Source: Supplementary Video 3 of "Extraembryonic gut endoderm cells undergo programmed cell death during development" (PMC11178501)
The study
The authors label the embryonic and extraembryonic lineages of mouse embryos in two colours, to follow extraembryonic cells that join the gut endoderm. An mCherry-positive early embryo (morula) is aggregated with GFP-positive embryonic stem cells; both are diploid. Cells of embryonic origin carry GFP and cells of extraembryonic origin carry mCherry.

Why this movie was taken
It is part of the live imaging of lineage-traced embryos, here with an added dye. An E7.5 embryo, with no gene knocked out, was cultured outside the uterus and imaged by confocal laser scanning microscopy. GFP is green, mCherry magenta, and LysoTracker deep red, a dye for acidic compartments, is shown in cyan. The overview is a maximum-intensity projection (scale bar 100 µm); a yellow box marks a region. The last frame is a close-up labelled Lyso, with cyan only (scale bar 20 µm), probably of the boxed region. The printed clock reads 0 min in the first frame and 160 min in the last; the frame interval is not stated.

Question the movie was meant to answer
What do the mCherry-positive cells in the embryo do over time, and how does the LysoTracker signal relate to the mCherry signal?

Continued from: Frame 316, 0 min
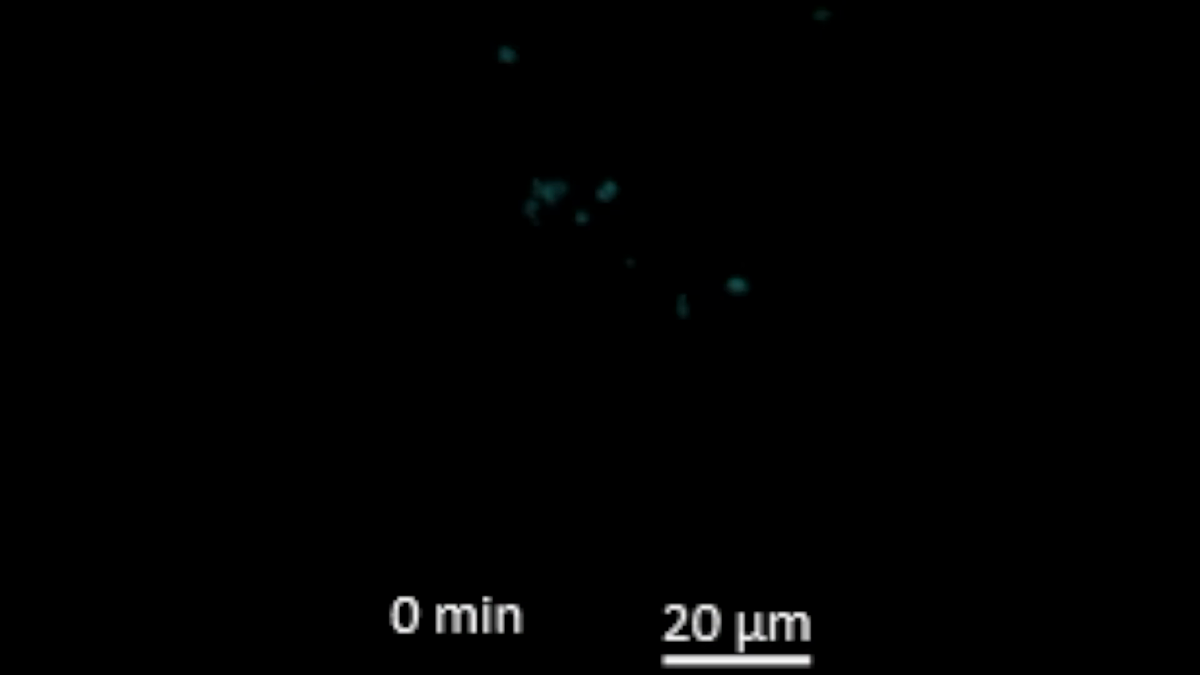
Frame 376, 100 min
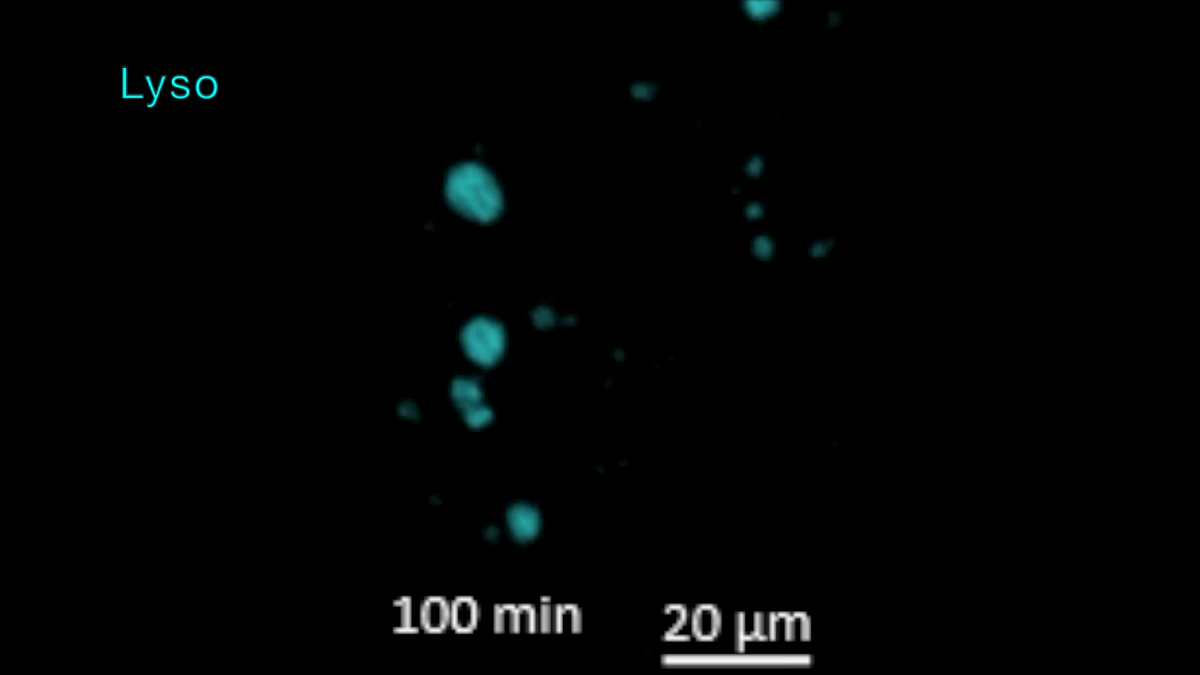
The dead extraembryonic cell's remains acidify across nearly their whole volume, in a staggered order. The round body shows only a small arc of LysoTracker specks at 0 min, but by 20 min dim signal fills its outline, about 8 µm across, with one brighter edge. The upper piece is barely a streak at 40 min and filled by 60 min, when the lower piece and a patch at the middle piece are still dim and ragged. All brighten further, the middle piece last, becoming two joined lobes by 100 min. The upper and lower pieces fit separate phagosomes turning acidic within 20 min and strengthening for another 20–40 min; the round body climbs more slowly, until at least 80 min. No membrane marker confirms engulfment.

The few puncta without mCherry, probably ordinary lysosomes, show no such sustained rise here, so dye loading alone does not explain the order. It could still add to the slow brightening, because LysoTracker also built up steadily in the overview, including the extraembryonic sheet.

In every piece the centre is at least as bright as the rim from the first clear signal, so the one-sided crescents in the merged view do not show acid spreading inward from the edge.

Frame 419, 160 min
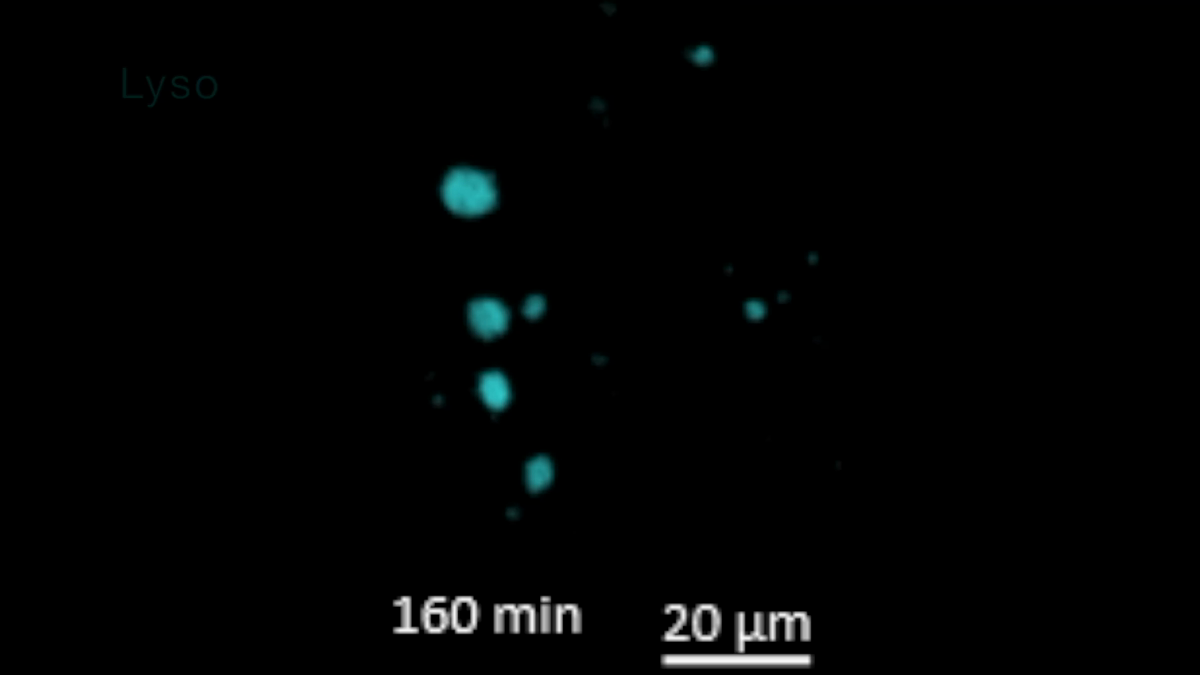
The dead extraembryonic cell's remains settle into sustained acidity and slowly become more compact. From 100 to 160 min the round body and all three pieces keep strong LysoTracker across nearly their whole outlines, so filling has given way to a plateau. The middle piece's two lobes press together at 120 min, become one oval by 140 min, and end as the brightest body, about 5 by 6 µm. This supports fusion of two acidic compartments, though overlap in depth remains possible. The lower piece moves about 5–6 µm closer to it, consistent with separately carried debris.

A roughly 3 µm body beside the upper piece brightens further; it was faintly acidic earlier, so it is probably a small fragment still acidifying. Farther from the chain, a row of three puncta becomes two joined ones, then a single clear spot, through lysosome fusion or loss from focus. Lasting acidity with only modest shrinkage, greatest in the middle piece, suggests active lysosomal compartments that digest slowly, though LysoTracker reports acidity, not digestion itself.

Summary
The gut epithelium of this E7.5 embryo mixes GFP-positive embryonic cells with scattered mCherry-positive extraembryonic cells. At 0 min it already holds whole mCherry cells, a compact round body and many small specks. In the boxed region, one elongated extraembryonic cell breaks into three linked pieces by 20 min, and these separate by 40 min. At least two more break up in the overview in the same 40 min, one beside the midline and one on the far flank. In the box, the upper and lower pieces gain LysoTracker by about 60 min; the middle one begins at 60 to 80 min and is filled by 100 min. The round body, probably an older dying cell, is acidic sooner, with dim signal across its outline by 20 min. From 100 to 160 min all four stay acidic, keep mCherry and shrink only modestly. This order fits apoptotic fragmentation, engulfment by neighbours and slow lysosomal digestion, but neither caspase activity nor engulfing cells are shown. Two nearby mCherry cells stay whole to 160 min, changing shape without clear LysoTracker. Elsewhere, LysoTracker rises most along the midline and the flank near the box, and as a faint haze in the extraembryonic sheet, while many whole mCherry cells persist. Meanwhile the arched fold's edge moves about 35–45 µm backward.

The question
The movie answers this partly. Extraembryonic cells show two fates: some fragment while others persist and reshape. The close-ups at 0, 20 and 40 min show one cell fragmenting before clear acidification; those at 60 to 100 min show its pieces gaining LysoTracker, and those at 120 to 160 min show both signals lasting. The overlap is thus strong in compact debris, where about 90% of the LysoTracker area in the box coincides with mCherry from 100 min on, and no signal is detected in the two whole cells. It is not exclusive, since some LysoTracker specks lack obvious mCherry and some mCherry specks lack LysoTracker. The study's Supplementary Video 1, without the dye, shows similar fragmentation, so the dye is not needed for it. Only one breakup is followed closely, and the movie does not show what triggers it, who holds the debris, or whether digestion finishes. LysoTracker cannot settle the second point: in mouse blastocysts it did not separate engulfed dying cells from dying cells with their own lysosomes [PMC8085119].

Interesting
1. Pieces of one cell acidify at different times, about 20 min or more apart, and on the far flank a newer body acidifies before an older one beside it. Each may sit in its own phagosome, perhaps in different neighbours. The stagger is fairly certain; its cause is not. Mosaic membrane labelling of embryonic cells, with a phagosome marker and blocked acidification, would test this.

2. LysoTracker specks without obvious mCherry increase along the midline throughout the recording. They could be ordinary lysosomes, further dye loading or embryonic debris: GFP, unlike mCherry, is dimmed by acid, so dying embryonic cells could go unseen. The steady rise in the extraembryonic sheet suggests that loading contributes. The increase is clear, the meaning speculative. Swapping the two reporters between lineages and staining for cleaved caspase-3 would help.

3. Acidic specks are far more abundant on the flank near the box than on the opposite one, and many specks line the arched fold, while whole mCherry cells persist elsewhere. Loss may be regional, perhaps linked to foregut formation or tissue strain, since the fold advances and living cells and debris shift unevenly; uneven dye access or depth could also produce the asymmetry. Confidence is low from one embryo viewed in projection. Mapping death and tissue strain in 3D across many embryos, then altering folding, would test it.

